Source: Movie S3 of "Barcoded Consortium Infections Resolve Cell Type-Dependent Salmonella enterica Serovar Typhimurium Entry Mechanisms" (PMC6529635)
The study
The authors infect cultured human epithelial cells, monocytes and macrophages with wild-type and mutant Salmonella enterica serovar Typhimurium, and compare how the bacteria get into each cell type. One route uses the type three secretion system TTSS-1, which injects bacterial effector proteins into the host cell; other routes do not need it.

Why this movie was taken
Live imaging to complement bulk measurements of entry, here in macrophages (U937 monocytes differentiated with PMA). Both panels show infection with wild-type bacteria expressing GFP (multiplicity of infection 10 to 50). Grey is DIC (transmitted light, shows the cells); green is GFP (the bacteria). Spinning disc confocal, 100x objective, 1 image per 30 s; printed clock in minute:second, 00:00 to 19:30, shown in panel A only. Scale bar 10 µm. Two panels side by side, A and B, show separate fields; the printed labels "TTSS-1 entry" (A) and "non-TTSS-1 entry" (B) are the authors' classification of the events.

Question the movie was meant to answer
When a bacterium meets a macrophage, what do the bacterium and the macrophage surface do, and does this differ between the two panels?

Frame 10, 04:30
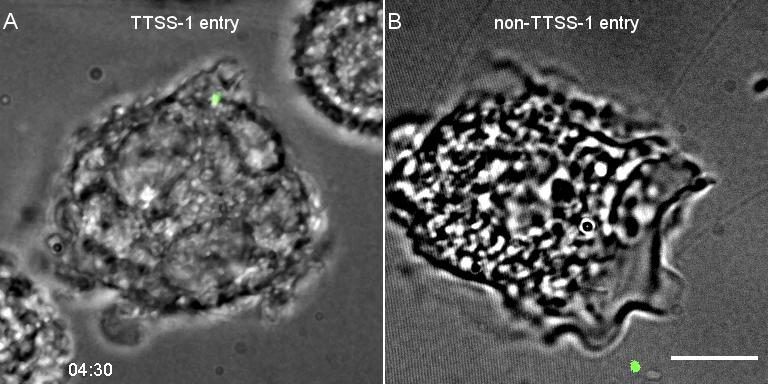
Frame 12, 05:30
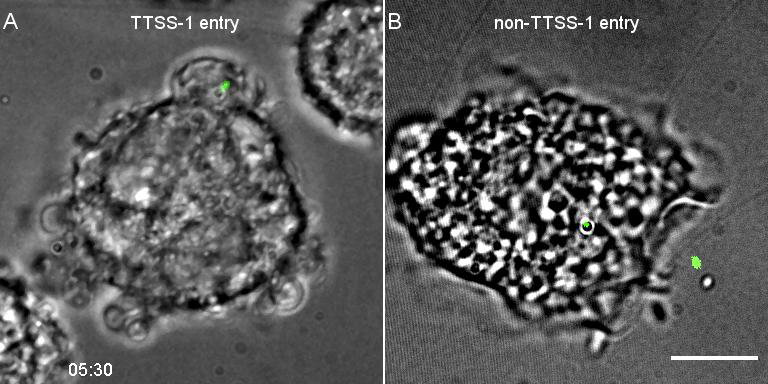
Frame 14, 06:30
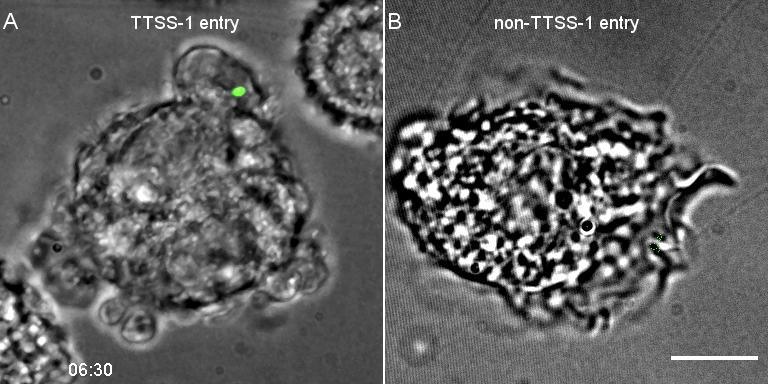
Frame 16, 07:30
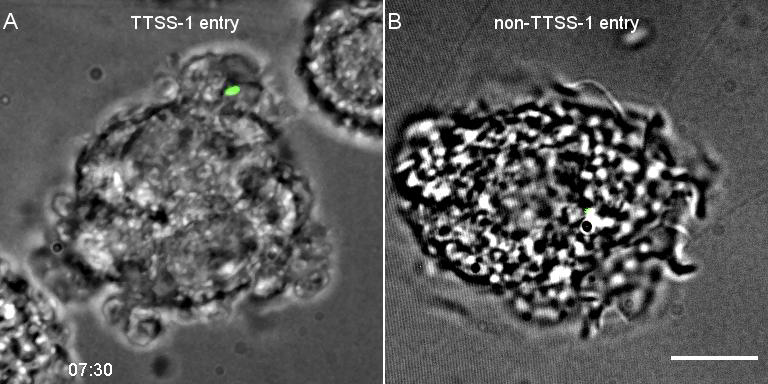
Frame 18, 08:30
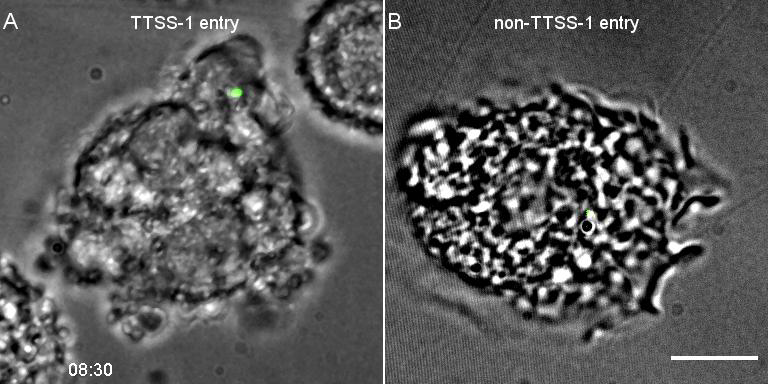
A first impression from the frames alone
The TTSS-1-labelled protrusion starts as a smooth, bleb-like dome and only later becomes a folded ruffle. Seen: the bacterium docks by about 00:30-01:30. Folds over it gather into a peak at 04:30, swell into a smooth rounded dome by 05:00-06:00, and become folded and lobed by 07:30. The bacterium is carried outward within the dome outline. Known: TTSS-1 ruffles are usually described as actin-driven folds, whereas smooth, quickly filling domes are typical of pressure-driven membrane detachment. Inference: in a macrophage, effectors or the host response may first weaken the cortex so that pressure lifts membrane around the bacterium, and actin then fills and folds the bulge. That would be a two-stage, bleb-to-ruffle entry.

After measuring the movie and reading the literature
Entry-site dome resembles bubbles elsewhere on the cell
In the one macrophage event available, surface folds came first over the Salmonella and then swelled into a smooth dome for about a minute, but the same cell raised similar bubbles at three edges with no visible bacterium, so the dome is not good evidence for a special bubble-first way in.

This rests on one event in one cell, with no actin, membrane or death marker, no mutant or uninfected movie, and 30 s sampling, so no mechanism can be tested here.

A GFP-labelled Salmonella reaches the upper edge of a macrophage at 00:30 and stays. The first reader saw a smooth, bleb-like dome rise over it and only later become a folded ruffle, and proposed that effectors first weaken the cortex, pressure lifts the membrane, and actin then fills the bulge.

The dome is real. Between 04:30 and 06:30 the membrane rises about 3.3 um, ending in a bulge about 9 um wide. Its interior is smoothest at 06:30 and textured and lobed by 07:00-08:00. The bacterium moves about 1.4 um outward and also sideways.

The order is not as stated. In this 1 of 1 event, folds and an upright sheet stand over the bacterium for about two minutes before any smooth dome. After the lobed stage the protrusion sinks to a fringe, and a second, broader smooth dome occupies the site from about 14:30.

Nor is a smooth bulge specific to the bacterium. Three other margin sites on the same cell make them with no visible bacterium: lower left from 03:00, before the dome; lower right at 05:30; right margin from 08:30. The one measured is as smooth inside (10.7-11.4 against 10.4). By 10-15 min blebs cover the lower half of the cell; its neighbour shows only small knobs. The reader's refuting condition is met in kind on one cell, not as a rate. Against this: the dome is the largest bulge and sits on the bacterium, most blebs come after it, and an out-of-plane bacterium could be missed.

Four of four panels in HeLa cells and monocytes show no clear dome before the folds, although one faint loop appears a frame before a monocyte ruffle, and these are other cell types.

The source paper prints this event in Fig. 3C as consistent with TTSS-1 entry, and separately notes circumferential blebbing in some macrophages as an early death sign. Such blebbing meeting a ruffle is the best account (about 0.5, inferred); an actin-built curved ruffle is the main rival (about 0.3); an effector-driven bleb aiding uptake is not excluded (about 0.1). Bleb niches dependent on a type III effector are known for Pseudomonas.

Verdict: a correct sight of a dome, a wrong starting point, and a mechanism this movie does not support.

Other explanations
1. Actin ruffle only: curved sheets seen edge-on, or a closing macropinocytic cup, look like a dome. For: folds first, arcs inside the dome at frame 13, about 2 min growth, break-up into lobes, rounded loops in ruffling monocytes. Against: smooth interior at frame 14 like the GFP-free hemisphere. About 0.3. Needs an actin marker; not available.
2. The reader's effector-driven bleb-to-ruffle entry. For: position, size, smooth then lobed; the faint loop one frame before the ruffle in S2A. Against: folds before the dome, a second smooth dome after, three GFP-free sites, no clear dome-first in 4 of 4 other panels. About 0.1. Needs actin plus membrane marker, mutants and myosin inhibition; not available.
3. Focus or optical artefact. For: halos, and some blebs drift out of focus. Against: sharp edge in consecutive frames, bacterium in focus, steady neighbour. About 0.05.
The remaining 0.05 is something else. Growth speed does not separate 1 and 2: the GFP-free hemisphere also took about 1.5-2 min by eye.

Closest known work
Nearest: PMC6529635 (source, opened): the same event in Fig. 3C, with blebbing named separately as an early-death sign. Left as new: only the remark that the printed dome follows folds and resembles GFP-free blebs on that cell.
PMC6175387 (passages opened): HeLa invasion ruffles, septins, ROCK2, myosin II; SEPTIN7 knockdown makes sites smoother and sheet-like. Same: entry-site shape and myosin II. Differs: epithelial cells, sheets and filopodia; no 'bleb' in the passages returned.
PMC3406100 (passages opened): Salmonella docking at rounded cells and ruffles in HeLa; no entry-site bleb in the passages returned.
PMC3776860 (passages opened): Pseudomonas ExoS, a type III effector, needed for bleb niches in epithelial cells. Same: bacteria inside effector-dependent blebs. Differs: species, and a niche after entry, not uptake.
PMC8293990 (passages opened): swelling and blebbing in pyroptotic astrocytes; not Salmonella.
PMC3009604 (abstract opening only): KSHV-induced blebbing with macropinocytic entry, so bleb-associated uptake is a known kind for viruses.

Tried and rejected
Whole-cell texture segmentation and a radial kymograph merged the target with its neighbours, not used. Automatic top-edge tracing broke on halos and folds, and its residuals did not show a smooth-dome minimum at frames 13-14 (17.1, 26.7): a failed measurement, not evidence either way; only the scale bar was kept. Line kymographs are used as pictures, their automatic edges discarded. Edge tracking of the right-hand bleb failed on its bright rim, so its size and timing are by eye. The texture box is fixed and only one GFP-free bulge was measured. Searches returned no Salmonella bleb-to-ruffle entry report, but match titles and abstracts only.

